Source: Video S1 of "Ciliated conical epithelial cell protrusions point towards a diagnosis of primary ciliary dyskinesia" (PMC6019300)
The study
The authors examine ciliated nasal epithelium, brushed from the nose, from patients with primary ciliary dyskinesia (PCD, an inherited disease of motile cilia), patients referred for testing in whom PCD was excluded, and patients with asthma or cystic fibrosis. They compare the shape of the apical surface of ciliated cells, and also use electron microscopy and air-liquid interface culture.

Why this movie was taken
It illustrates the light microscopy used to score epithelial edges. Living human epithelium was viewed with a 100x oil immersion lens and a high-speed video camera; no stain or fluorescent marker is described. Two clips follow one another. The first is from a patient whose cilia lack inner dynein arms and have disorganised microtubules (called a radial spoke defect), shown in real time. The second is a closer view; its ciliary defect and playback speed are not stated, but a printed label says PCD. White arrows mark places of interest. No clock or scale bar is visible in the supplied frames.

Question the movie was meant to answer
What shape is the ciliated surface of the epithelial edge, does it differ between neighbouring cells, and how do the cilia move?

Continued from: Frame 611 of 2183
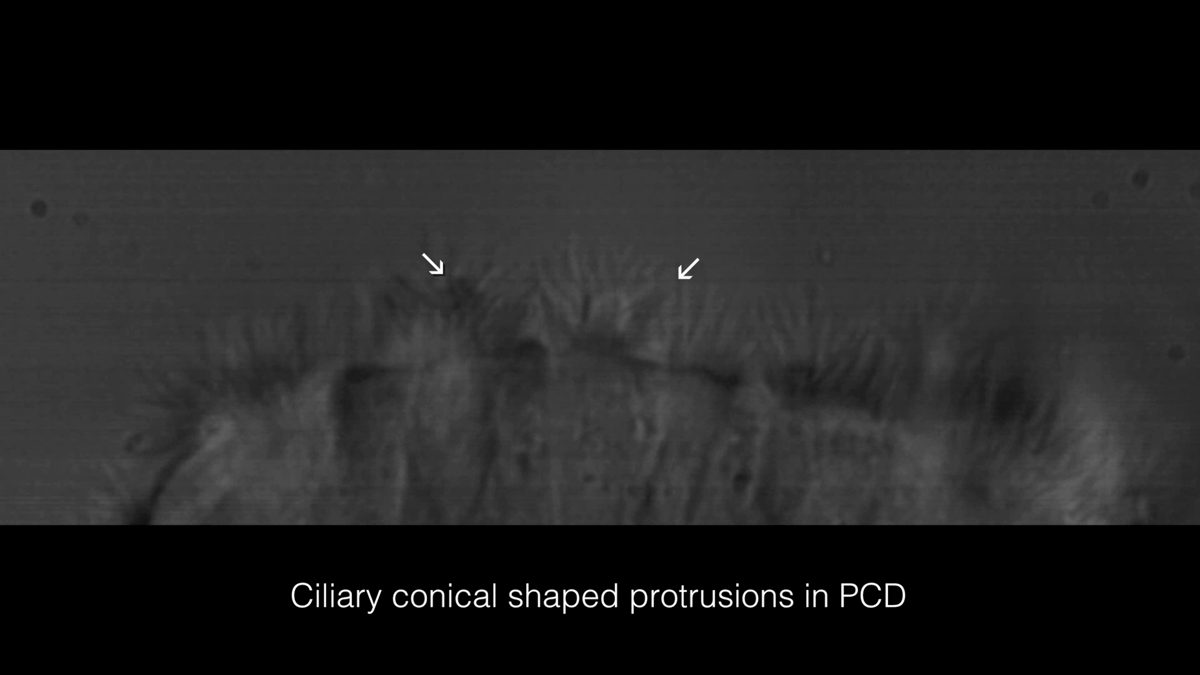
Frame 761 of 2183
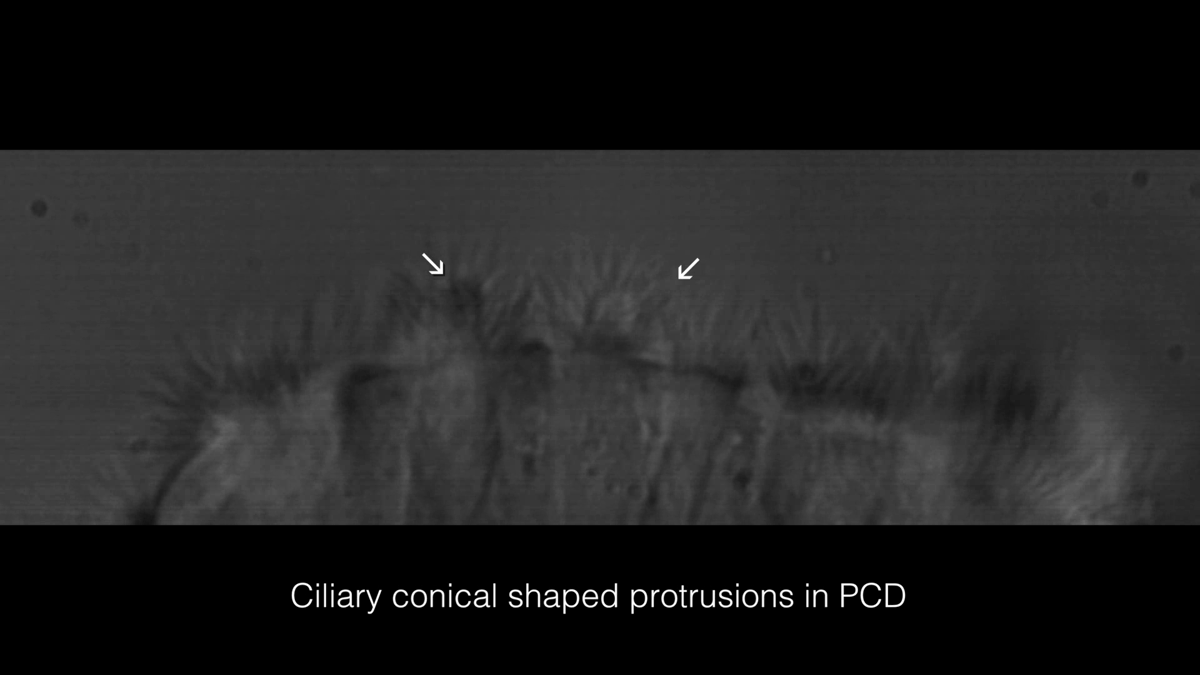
The first strip's cilia bend in small groups here, but this stretch repeats what the movie showed at about frames 39 to 189, so it adds views of the same strokes rather than later behaviour. On the rounded end cell, blurred, tilted shafts separate into a spiky fan, regroup and splay again, with their bases fixed along the same curved apex. Neighbouring groups again take no common posture, which fits axonemes that still generate sliding force but control its timing and direction poorly; strokes between samples are missed. The movement is not confined to this cell: shafts change along almost the whole edge, including those on both tufts, so dyneins are active on raised and flatter apices alike.

Both tufts keep their outline while their cilia clump and part, so beating is not remodelling the surface. The strip is mostly steady apart from the repeated brief jolt. Beneath the first dome, the dark line becomes more continuous, running from the corner of the adjoining column over a pale, rounded cell top. That leans toward two apices overlapping in depth, though a slight focus change could also reveal it. The second mound keeps its band and remains unresolved.

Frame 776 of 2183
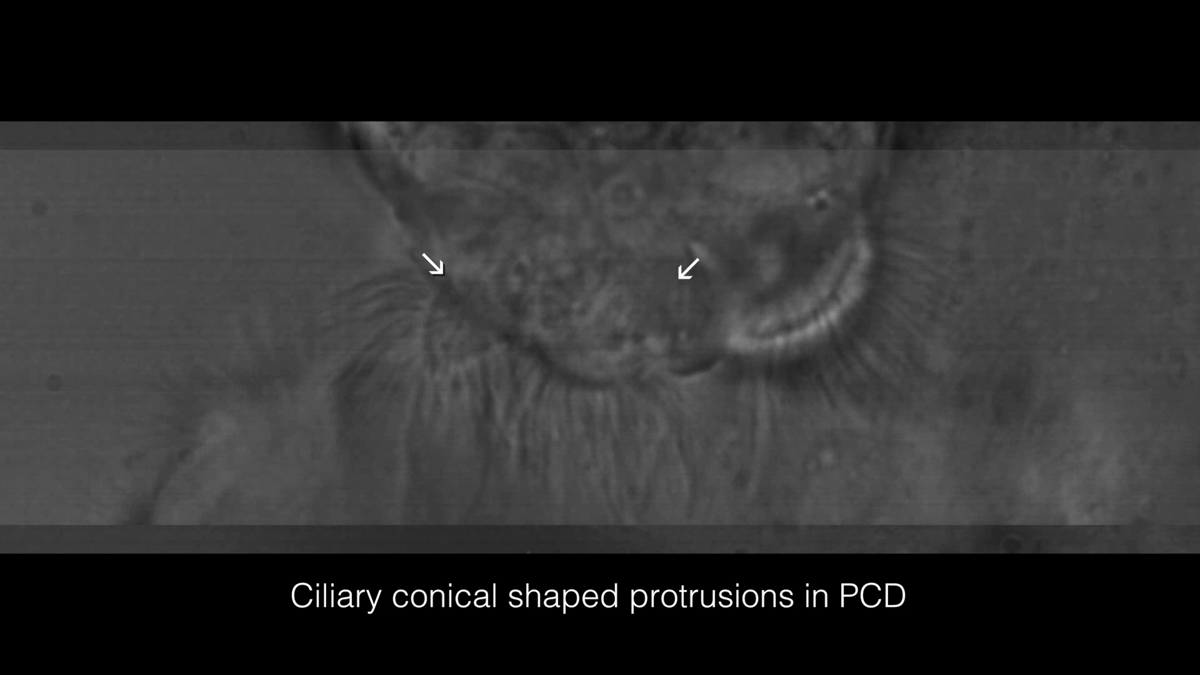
The apparent replacement of the strip by a rounded mass of cells is a dissolve between recordings, not tissue collapse or cell growth: the old columns fade in place as a second epithelium strengthens over them. The first strip therefore leaves view with both tufts still standing, and whether they are protruding apices or overlapping cells stays unresolved. The arrows still mark positions in the first clip and should not be read onto the new tissue.

The new epithelial edge already looks strongly curved, with cilia radiating outward. On one side, a cell bows outward beneath a bright, finely striated crescent, probably the row of ciliary bases and basal bodies under its apical membrane, and its cilia splay along that curve. Next to it, a small dark-edged bulge separates it from the neighbouring surface, suggesting that apical shape differs between cells here too. Because two images are blended, ciliary crossings and changing posture cannot yet be used to judge beating.

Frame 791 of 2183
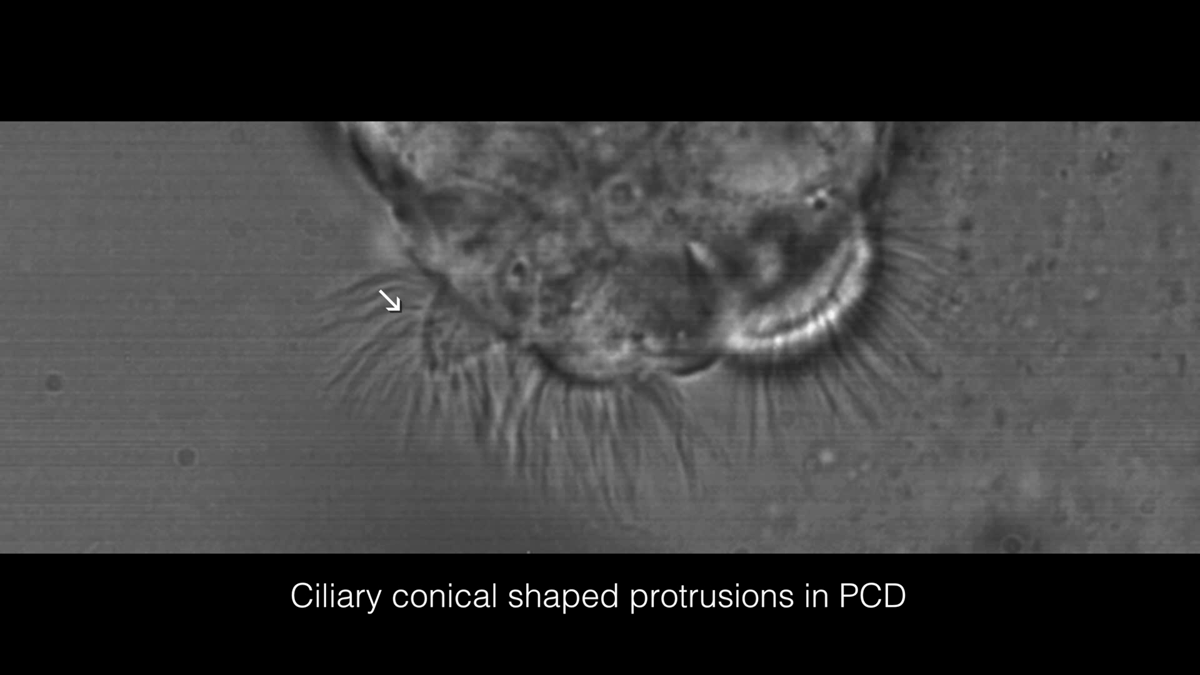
The second epithelium is almost alone as the dissolve nears its end, and its cells hold their outlines while the first strip's ghost fades; the gain in contrast is editing, not growth. Apical shape clearly differs between neighbours. At the new arrow, a small mound projects beyond a dark line that continues the tissue edge, with dark points around its rim, possibly ciliary bases, and cilia splaying outward. This could be a conical apex, but the line across its base also allows a ciliated cell lying behind.

Across the cluster, one cell has a broad, smooth convex apex: a finely striated outer band, a thin dark line and a paler inner zone fit ciliary bases over basal bodies and cortex. The small bulge beside it seems to carry no cilia of its own, so it may be a non-ciliated cell or a membrane bleb.

The shafts barely change posture over these samples, but with playback speed unknown and the interval short, that does not show immotility.

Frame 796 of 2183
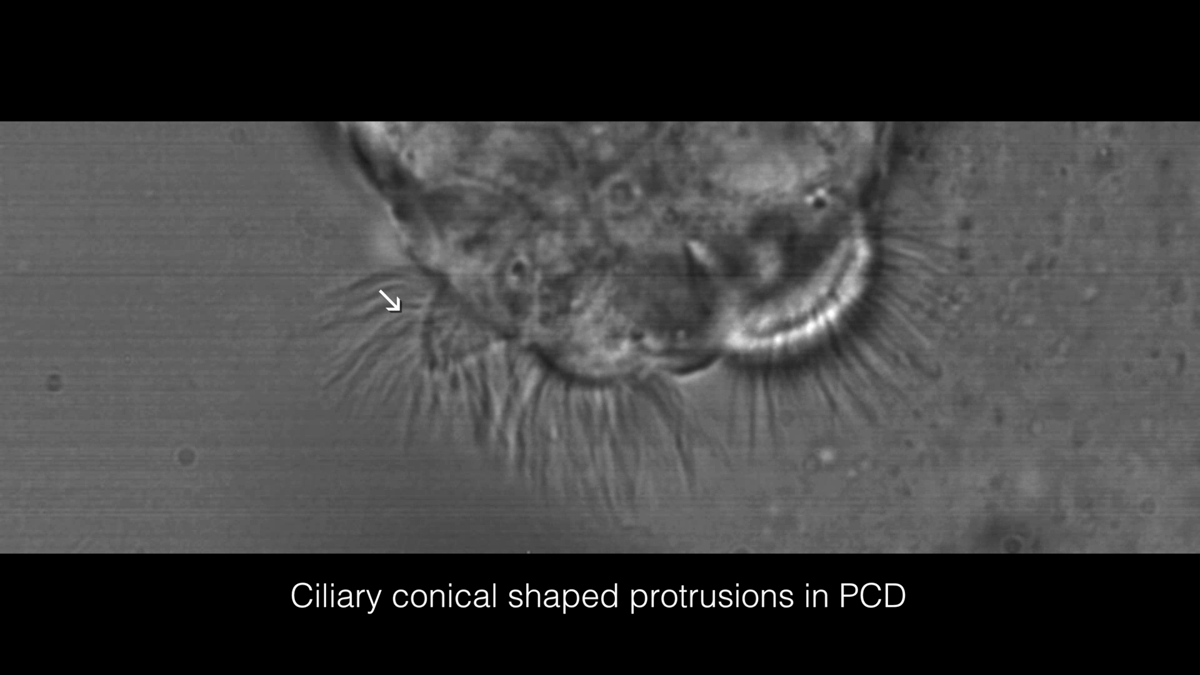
The second epithelium is almost unchanged over this short interval, in which the last of the dissolve clears. Its cells keep their borders and surface profile, and the mound at the arrow keeps the dark line across its base, so a conical apex and a ciliated cell lying behind the edge both remain possible.

On the broad convex cell, a few shafts change slightly in sharpness and apparent spacing beyond a basal row that stays fixed. Because overall contrast is still rising as the first clip fades, this is better explained by the end of the blend than by bending of the axonemes. The longer cilia of the neighbouring cells keep nearly the same splayed posture.

Small particles around the tissue also stay in place, so there is no visible sign of cilia driving flow here. They may be stuck to the glass, however, and the unknown playback speed means this stillness cannot be read as immotility.

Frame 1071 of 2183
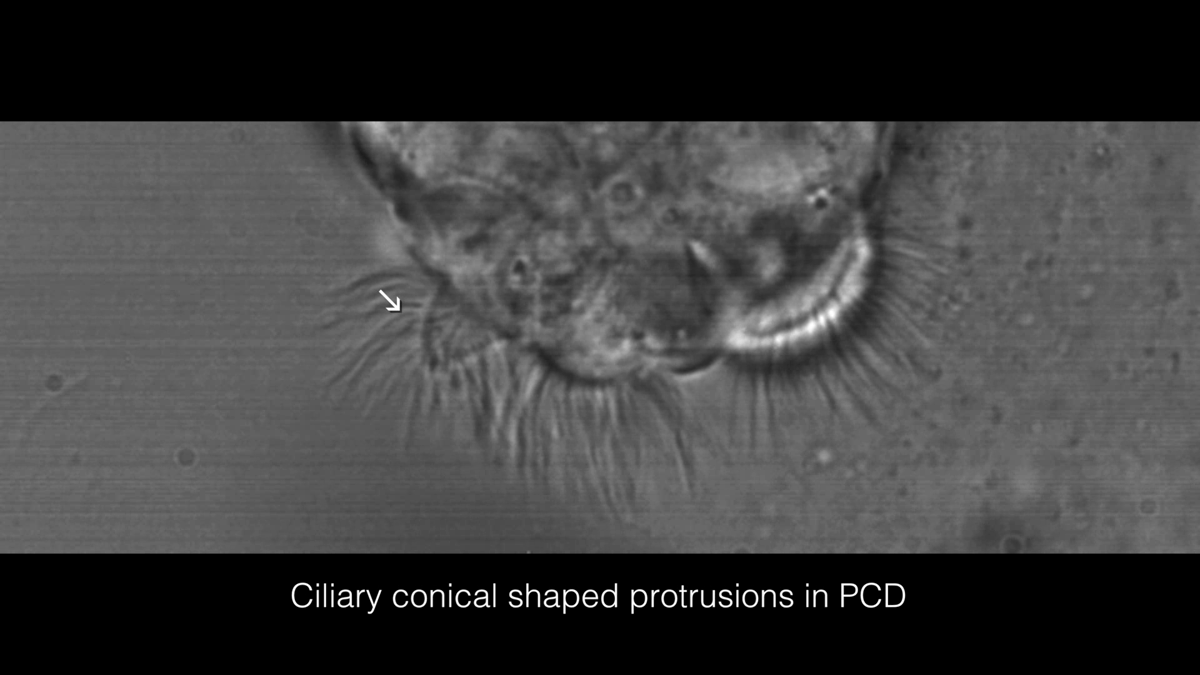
The second epithelium's cilia hold essentially one posture throughout this much longer interval, which makes static or barely moving axonemes more likely. Individual shafts keep the same spacing and lean along the broad convex cell, around the arrowed mound and on the longer-ciliated neighbours, and they stray no further than the borders of the cells themselves do. An active beat would be unlikely to return every group to the same posture at each sample.

A faint strand, perhaps mucus or debris, shifts in the fluid well away from the cells, so the recording is not simply frozen. Near-stillness would fit failed dynein-driven sliding, but this clip's defect and playback speed are not stated, and trembling finer than the jitter of the tissue image would be missed.

The cells' different apical shapes also persist without visible beating, so active bending is not needed to maintain them from moment to moment. The mound keeps its ciliary fan and basal line, leaving its origin unresolved.

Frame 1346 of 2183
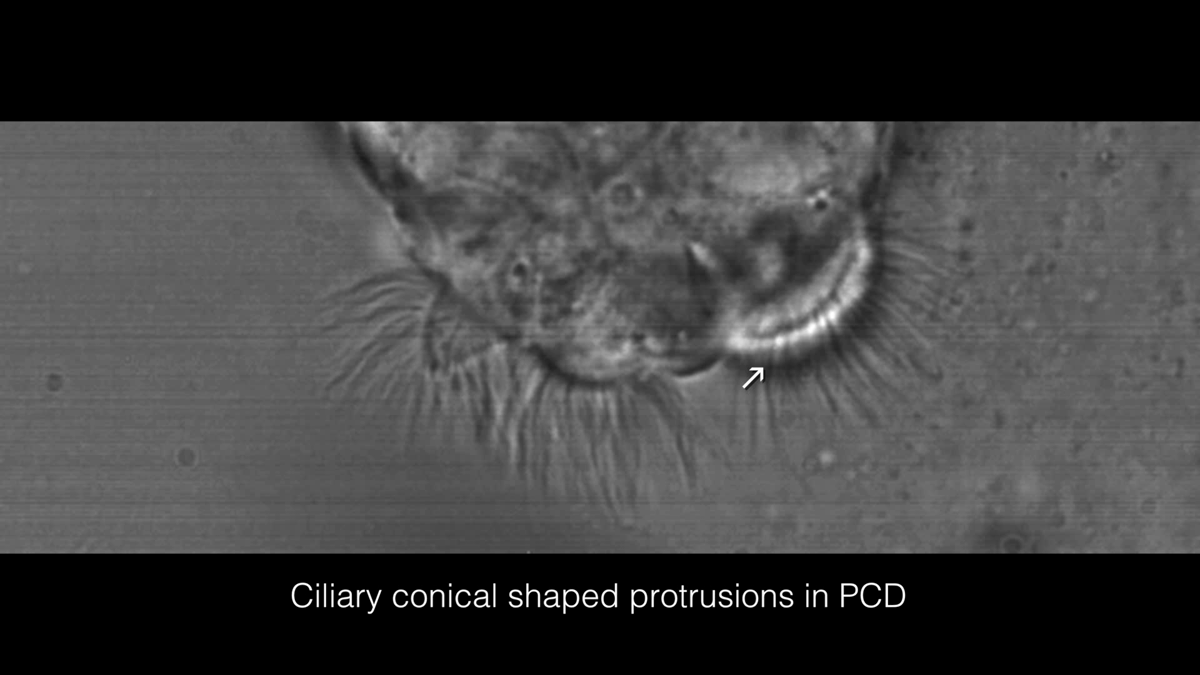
The second epithelium's cilia again hold one posture and its cells keep their shape, so this stretch strengthens the case for static or barely moving axonemes. On the broad convex cell, individual shafts keep the same spacing and lean beyond an unchanged row of bases. The strand in the fluid changes position and angle, and small particles beside this cell have crept a small fraction of a cilium's length in a common direction, so the fluid is live. That creep looks like slow bulk drift rather than a current driven by still cilia. Near frame 1329 the strand vanishes and the particles jump back as the arrow moves to the convex cell: the recording has restarted after about 545 frames, so the last samples repeat the clip's beginning.

This cell carries its cilia on a wide, smooth arc with the striated basal band following the curve, unlike the small mound across the cluster. Because that band is continuous with the cell body, its curvature probably belongs to the apex itself rather than to a cell behind. An altered actin-rich cortex could bow it outward, but so could rounding or curling of the brushed fragment. On such an apex the shafts diverge, which would probably weaken fluid coupling between them even if they could beat.

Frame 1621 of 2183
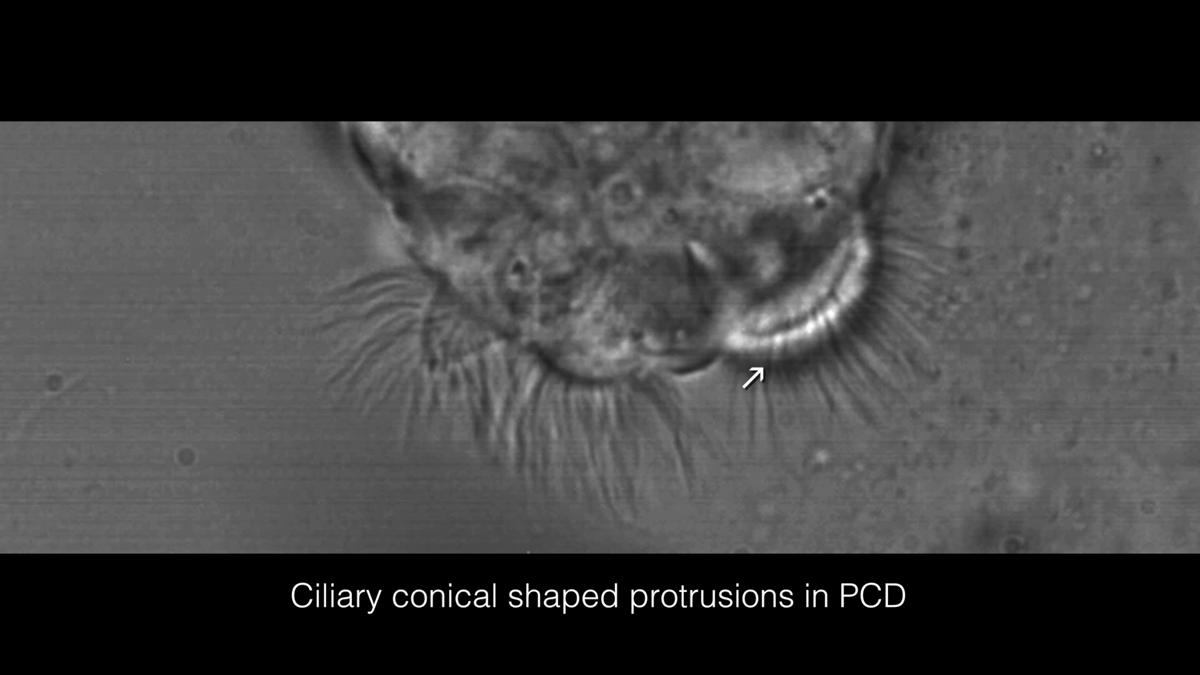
The second epithelium's cilia still hold their posture and its cells their shape, but this interval is a second showing of the recording already seen at about frames 800 to 1075, now with the arrow on the broad convex cell. The drifting particles and the strand in the fluid pass through the same positions in the same order. The stillness here therefore confirms the earlier reading without lengthening the time over which the cilia were watched. Shafts on the convex cell keep their spacing and lean, and the longer cilia on its neighbours remain splayed.

This fits axonemes whose dyneins generate little or no effective sliding, in contrast with the bending cilia of the first clip. Loss of activity after brushing, through injury or ATP depletion, could also leave cilia still. I see no clear rearrangement of granules inside the cells to show that they remain active. The wide arc and the smaller mound across the cluster are stable, different profiles within this one recording, but that does not show whether the ciliary defect produced them.

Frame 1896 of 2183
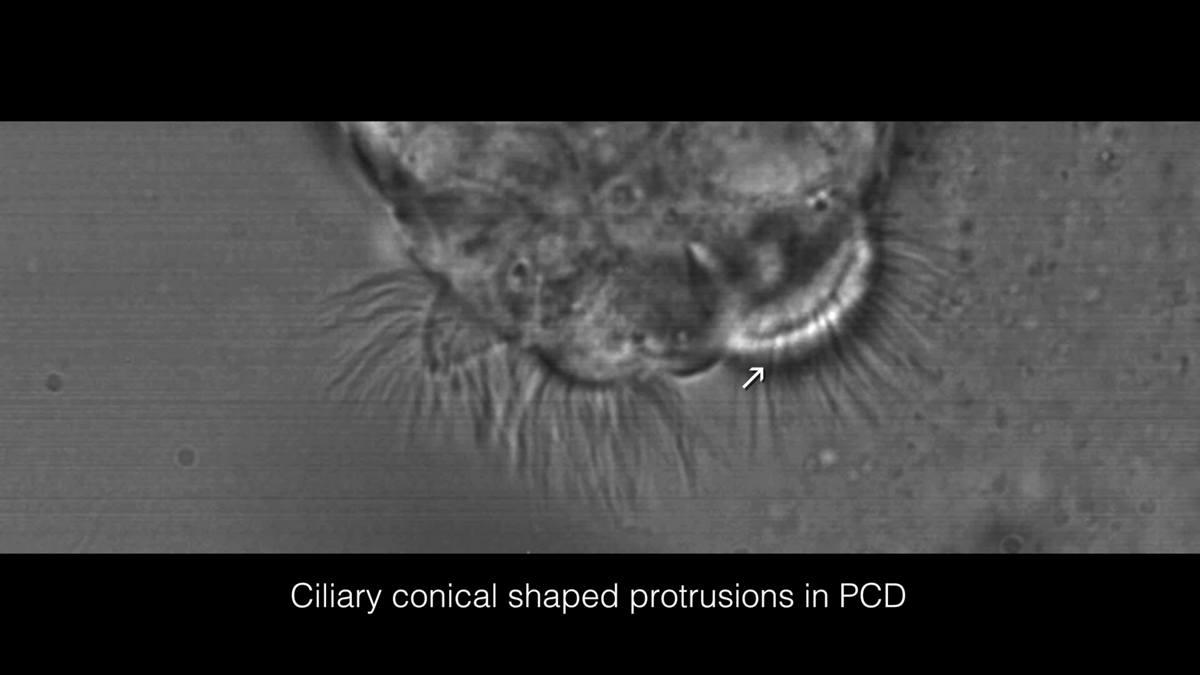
The second epithelium's cilia still show no beat: shafts on the broad convex cell and its longer-ciliated neighbours keep nearly the same lean and spacing. The surface profile also holds, with the wide arc, the small bare bulge beside it and the distant mound all unchanged in outline. Most of this interval repeats the fluid and cell positions seen at about frames 1075 to 1328, so it is the same stillness shown again.

Only the last sample differs slightly, because the recording restarts once more at about frame 1873. The row of ciliary bases looks smoother, a pale patch inside the convex cell becomes narrower and some shafts change sharpness, all together, as the view returns to the slightly different focus of the clip's beginning. The strand in the fluid disappears and a bright particle jumps back against its earlier creep for the same reason. None of this is bending, organelle movement or cilia-driven flow.

The stillness remains compatible with failed dynein-driven sliding, but equally with cilia that lost activity after brushing.

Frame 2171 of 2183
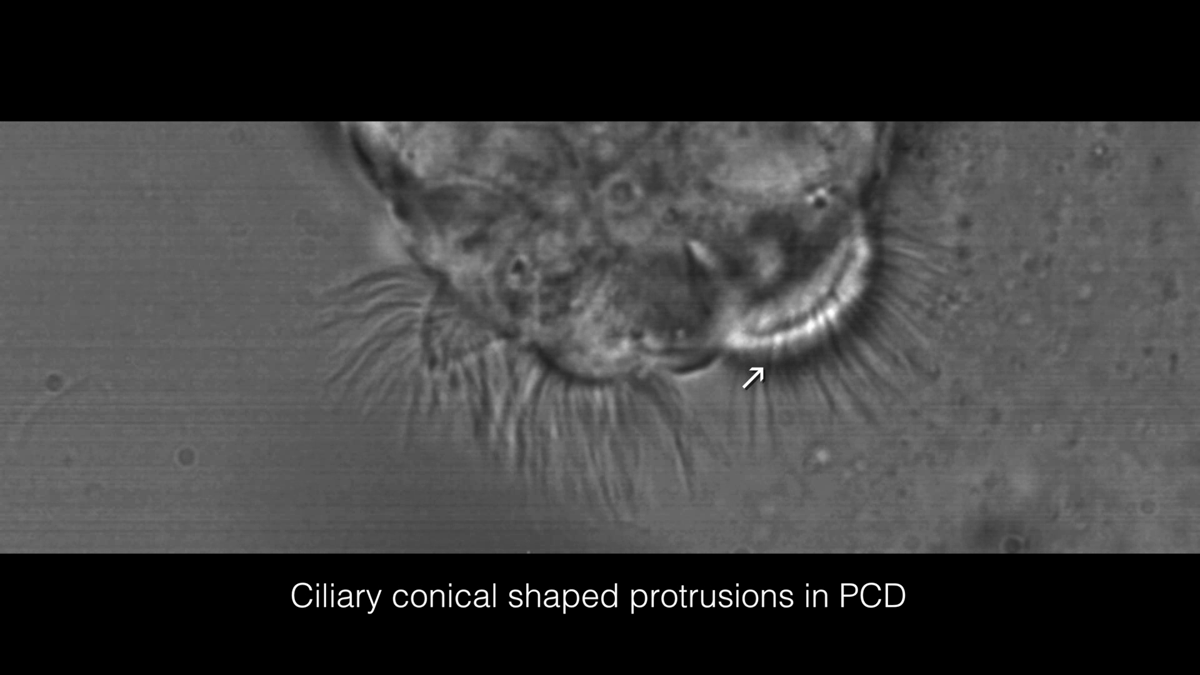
The second epithelium's cilia remain without visible beating and its cells keep their different apical shapes, but this is now the third showing of the same stretch of recording, first seen at about frames 805 to 1080. Shafts on the broad convex cell keep their lean and spacing over a fixed row of ciliary bases, and the longer cilia on neighbouring cells stay splayed. The slight variations in the basal row are no larger than those between neighbouring samples, so they do not indicate bending or cortical remodelling.

The strand in the fluid returns to view and changes position and curvature along the course it took before, while a bright particle beyond the cilia creeps the same short way again. Slow drift and Brownian motion could account for both, with no sign of sustained cilia-driven flow.

Together, the clips show bending cilia in one epithelium and near-static cilia in another, with uneven apical profiles in both. Raised profiles therefore do not require vigorous beating, but the movie cannot establish whether a ciliary defect, cortical change, overlap or brushing produced them.

